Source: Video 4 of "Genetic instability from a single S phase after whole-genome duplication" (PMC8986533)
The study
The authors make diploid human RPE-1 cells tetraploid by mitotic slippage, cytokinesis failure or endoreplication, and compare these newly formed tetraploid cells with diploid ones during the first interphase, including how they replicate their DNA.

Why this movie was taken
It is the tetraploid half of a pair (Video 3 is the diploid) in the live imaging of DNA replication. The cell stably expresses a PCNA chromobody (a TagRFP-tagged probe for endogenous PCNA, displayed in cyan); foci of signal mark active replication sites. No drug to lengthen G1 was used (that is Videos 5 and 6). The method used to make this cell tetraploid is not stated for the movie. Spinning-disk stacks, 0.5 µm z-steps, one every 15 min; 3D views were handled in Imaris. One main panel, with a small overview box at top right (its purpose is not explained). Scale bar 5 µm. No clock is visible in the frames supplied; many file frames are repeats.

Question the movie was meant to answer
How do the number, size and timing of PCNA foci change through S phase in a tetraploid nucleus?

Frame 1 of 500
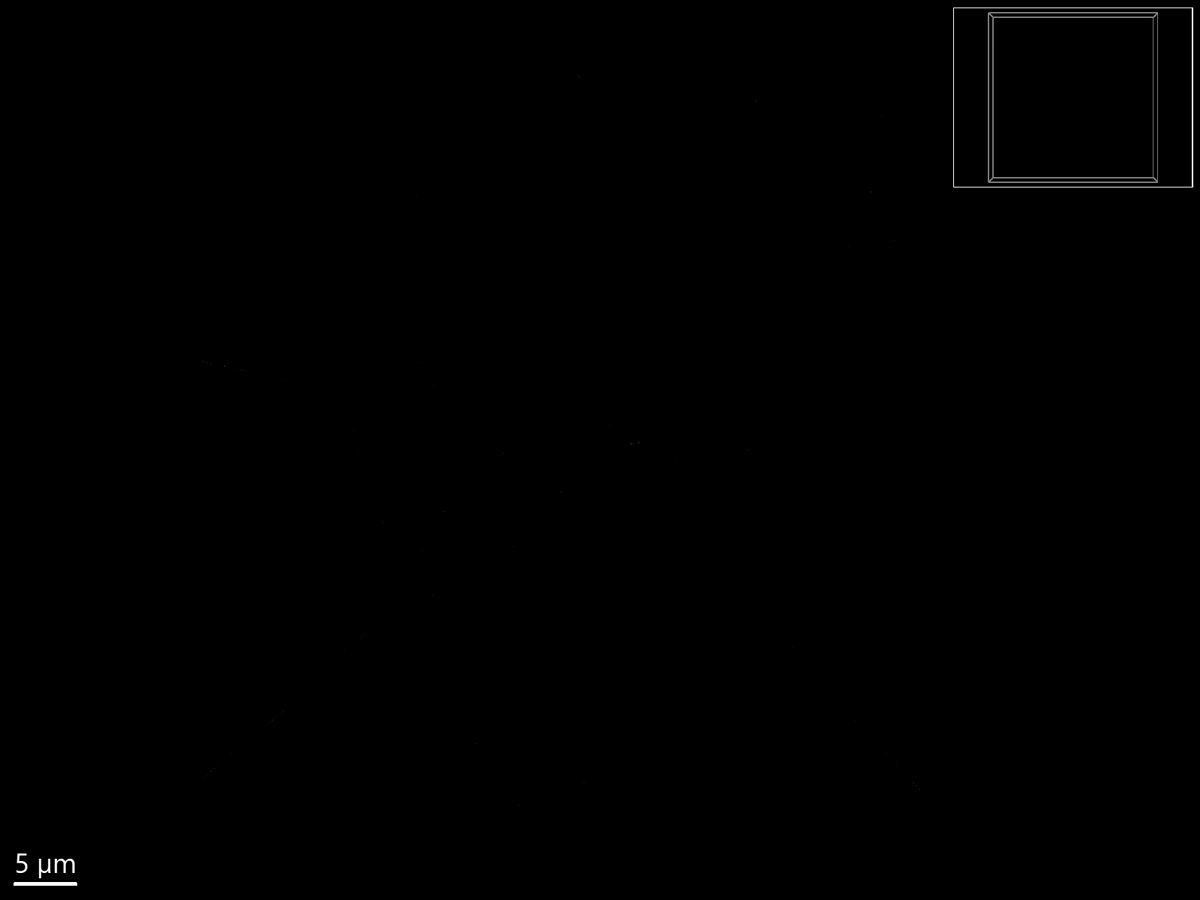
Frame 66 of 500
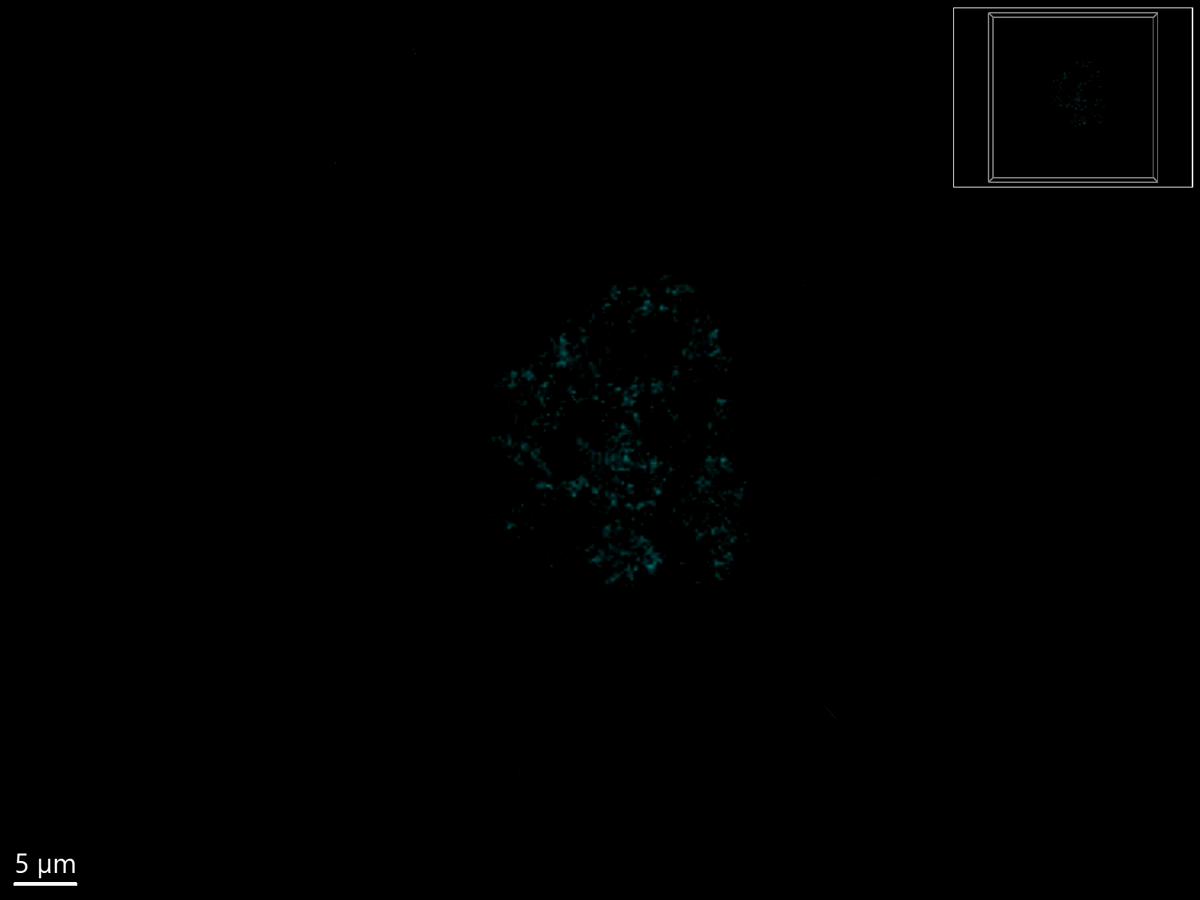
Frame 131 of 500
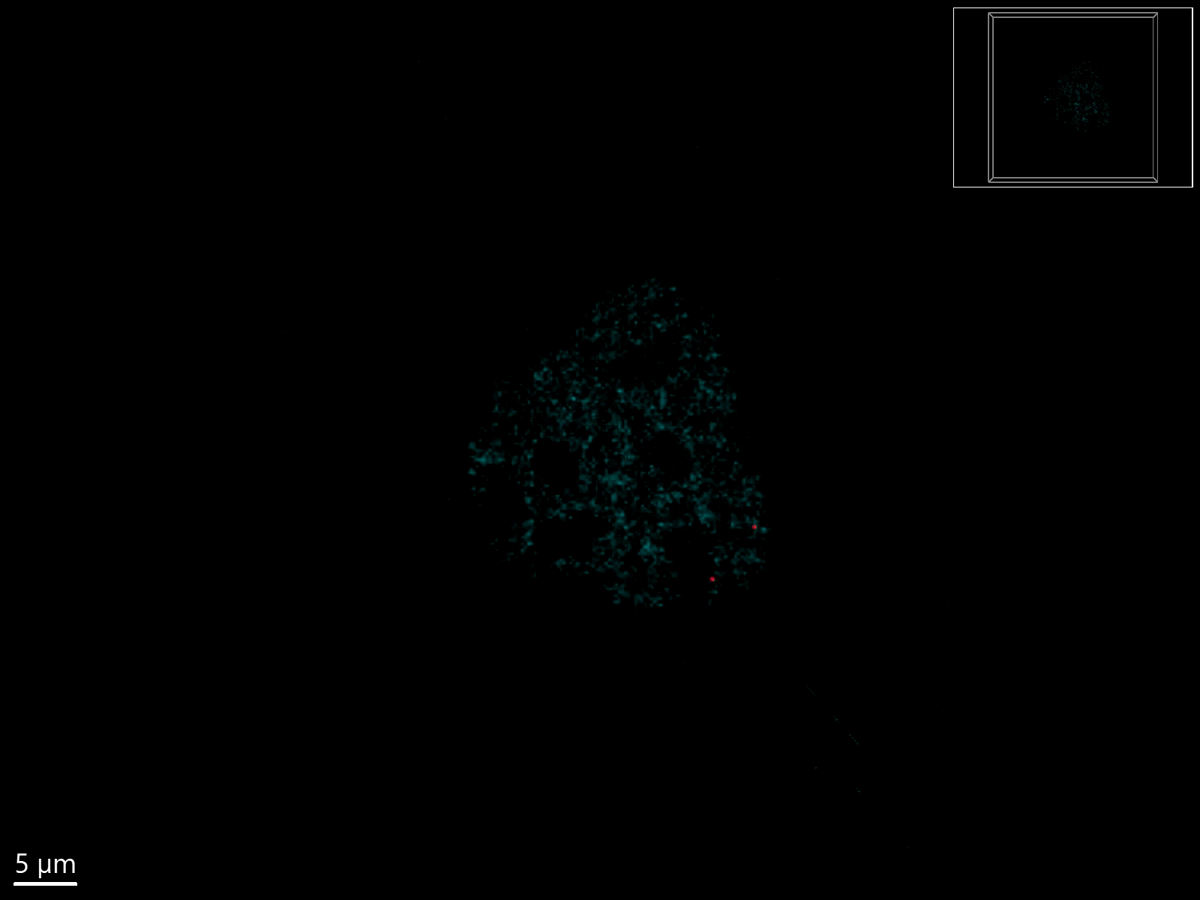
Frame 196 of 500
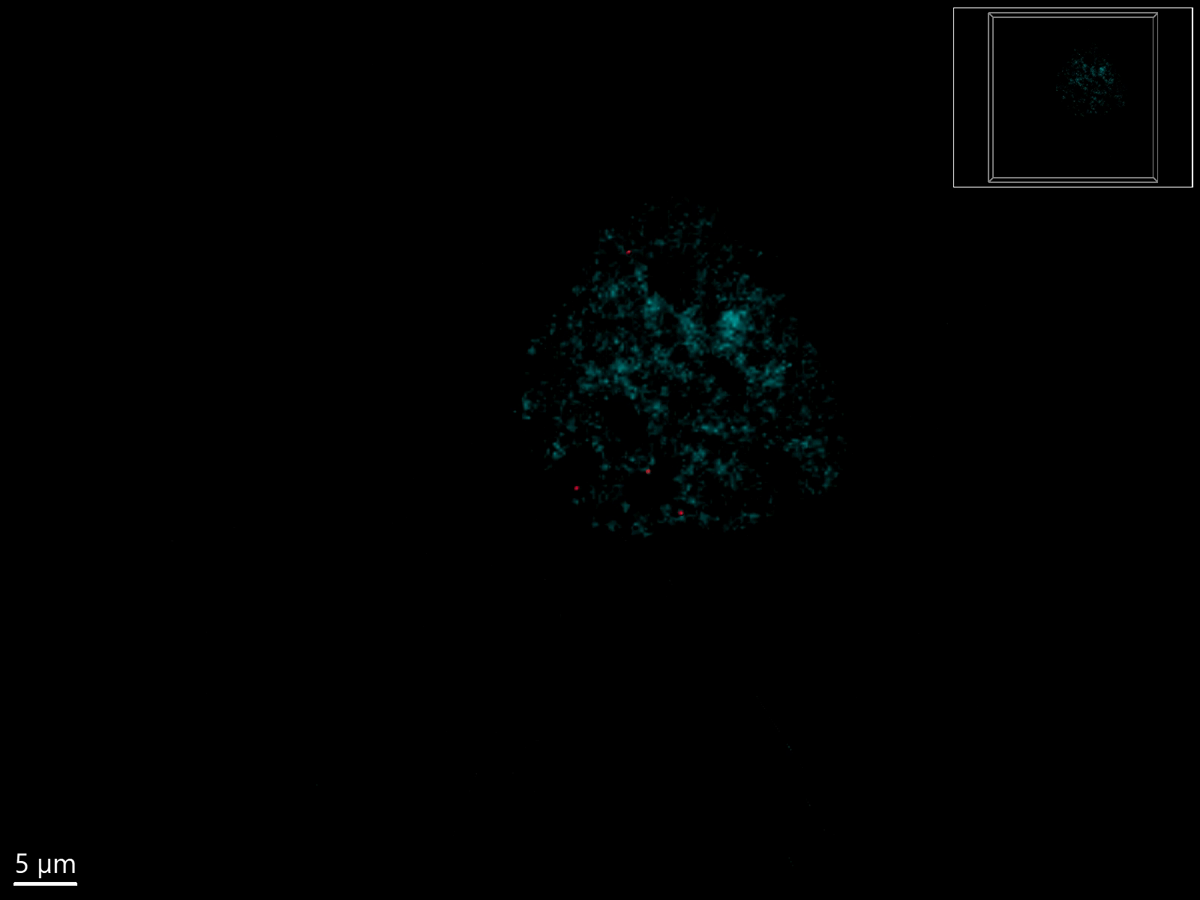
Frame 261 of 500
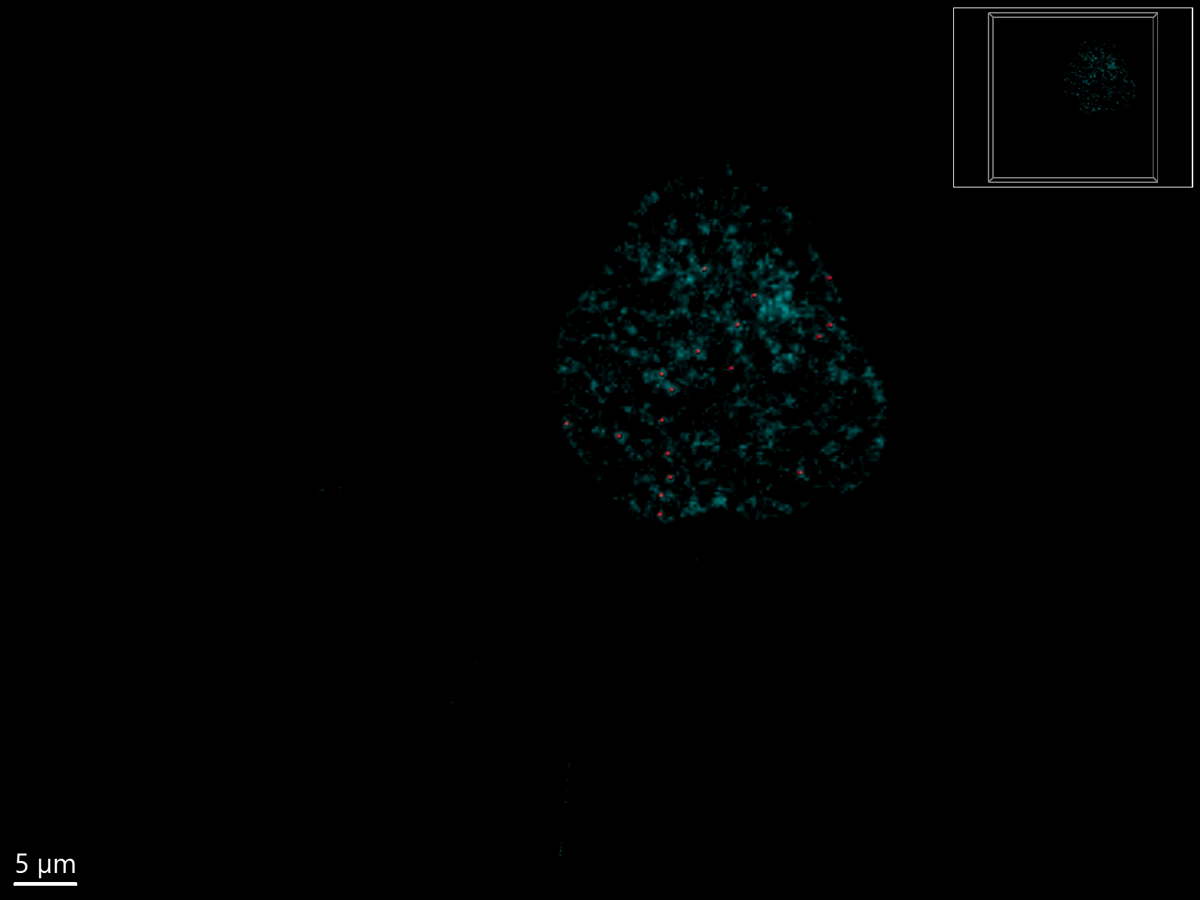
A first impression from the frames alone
Visible PCNA rises greatly during S phase: the nucleus enters S with very little and ends with a large unloaded pool. Frames: before S (frame 1) no diffuse nuclear pool is visible. Early foci (15-131) are dim and still show no pool between them, foci become very bright by 371-429, and from 455 a strong pool fills the nucleoplasm and remains at 500 with no foci. Clamps released from finished forks can explain the jump between 442 and 455, but they cannot explain why the pool was invisible when almost nothing was loaded at frame 1. Inference: available PCNA, or the probe stabilised by binding it, accumulates mainly during S, so this nucleus may start copying doubled DNA with a small supply and build it up while replicating. Ordinary S-phase induction or antigen-dependent probe stabilisation could give the same trend.

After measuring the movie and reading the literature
Visible PCNA rises through S phase, diploids included
The replication clamp PCNA looks almost absent when this doubled nucleus starts copying its DNA and abundant when it finishes, but all four filmed cells, normal ones included, show the same trend, the display hides dim signal, and a roughly two-fold rise of PCNA is already published for ordinary cells.

What cannot be settled here comes first: these are rendered, contrast-stretched movies without raw intensities, one cell per condition. They cannot say how much PCNA a nucleus holds.

PCNA is the sliding clamp that tethers polymerases to DNA. The first reader saw that this tetraploid nucleus begins S phase with almost no visible PCNA and ends with a bright unloaded pool, and proposed that a doubled genome starts on a small supply and builds it up while replicating.

The displayed trend is there. In Video 4 the signal is 5% of its G2 level early in S, 26% at mid-S and 90% at three quarters, and ends as a diffuse pool with dark nucleoli. But the rise occurs in 4 of 4 cells, including both diploids. It is not a mark of tetraploidy.

Nor can 'absent' be kept. Between early foci the display reads exactly zero. At frames 276-282 the brightness distribution shifts by 13.6 grey levels with slope 1.02, as if nucleoplasm just under the floor had been lifted above it. This step is unique to Video 4, so it explains its late jump but not the general rise. At the end of S the displayed total dips and rebounds in 4 of 4 movies, although unloading clamps should only move them. The display is not linear.

A real component is likely. In Video 3 one neighbouring nucleus without foci shows a clear pool while the early-S nucleus beside it is dim. Knock-in mRuby-PCNA in diploid RPE-1 is published to stay low after mitosis and then rise about two-fold. Probe stabilisation by antigen, shown for other chromobodies, may add to it; untested here. That clipping inflates two-fold to the apparent twenty-fold is inference.

Video 4 is the slowest of the four, in the direction the paper would predict, but with one cell and a display step in the same movie this is weak. The paper already reports the core biology by blot: sorted G1 tetraploids have too little PCNA per DNA, corrected by longer G1. It plots replication site numbers, not total PCNA, through S.

One lead remains, and its test was poor. The paper's spot threshold is fixed on the brightest frame, so rising brightness could under-count early foci. My relative count agrees, but it also finds hundreds of false peaks in G2 and the gap exists in the diploid too; the paper's EdU counts support fewer sites.

Verdict: an ordinary, published rise, exaggerated by display clipping.

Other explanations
1. Antigen-dependent probe stabilisation following a real PCNA rise: about 50% as a contributor, not exclusive. Seen: nothing decisive. Published for other chromobodies, 8.5-9.7-fold for a turnover-accelerated beta-catenin probe. Test needed: knock-in tag or PCNA immunostaining per stage; cannot be run here.
2. A tetraploid-specific shortage made good during S and visible in this movie: about 12%. For: Video 4 is slowest of 4 (0.26 of G2 at mid-S); paper's G1 blots show low PCNA/H2B in tetraploids. Against: n=1, display step in the same movie, both diploids rise too (2 of 2). Test needed: raw integrated signal per DNA in many cells; cannot be run here.
3. Display or exposure artefact only, with constant total PCNA: about 10%. For: clipping, step, non-conservation. Against: Video 3 neighbour (1 nucleus), published rise.
4. Bleaching: works against a rise; Video 6 fades after S, 2.70 to 1.40.
5. Focus or z-drift: not tested; unlikely over 67 stacks and four cells, possible for single steps.

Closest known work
Nearest: PMC5464964 (passages read): endogenous mRuby-PCNA in RPE-1, BJ, HeLa, MCF10A and mouse cells, low in early cycle then about 2-fold up; uniform in G1 and G2, most granular at the end of S. Same trend; differs in being diploid, knock-in tagged and quantified. What is left as new: only the display of this trend in a newly tetraploid nucleus, n=1.
PMC8986533, source (read in part): low PCNA per DNA in tetraploid G1; no accumulation curve within S.
PMC3447815 (passages read): PCNA chromobody in HeLa, homogeneous diffuse nuclear signal in G1; suggests a pre-S nucleus need not be black. Different line.
PMC11311332 (passages read): says PCNA is scarce in early G1, peaks in S and stays abundant.
PMC6640688 (passages read): antigen-mediated chromobody stabilisation, mainly beta-catenin.
PMC7360579 (passages read): E2F-dependent transcription in S sets replication capacity; RPE-1 mRuby-PCNA, not tetraploid.

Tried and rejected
Pre-S pool at 8x gain: none shown, but values are clipped at zero, so no evidence of absence. Conservation of displayed signal across S/G2 as a linearity test: failed in 4 of 4. Background outside the nucleus as a floor monitor: uninformative, already near zero. Offset/slope fit as a step detector: found one almost purely additive step, in Video 4 only; not general. Relative-threshold foci count: fails in G2. Absolute comparison between movies dropped: settings unknown. Videos 1 and 2 not opened (no PCNA label).

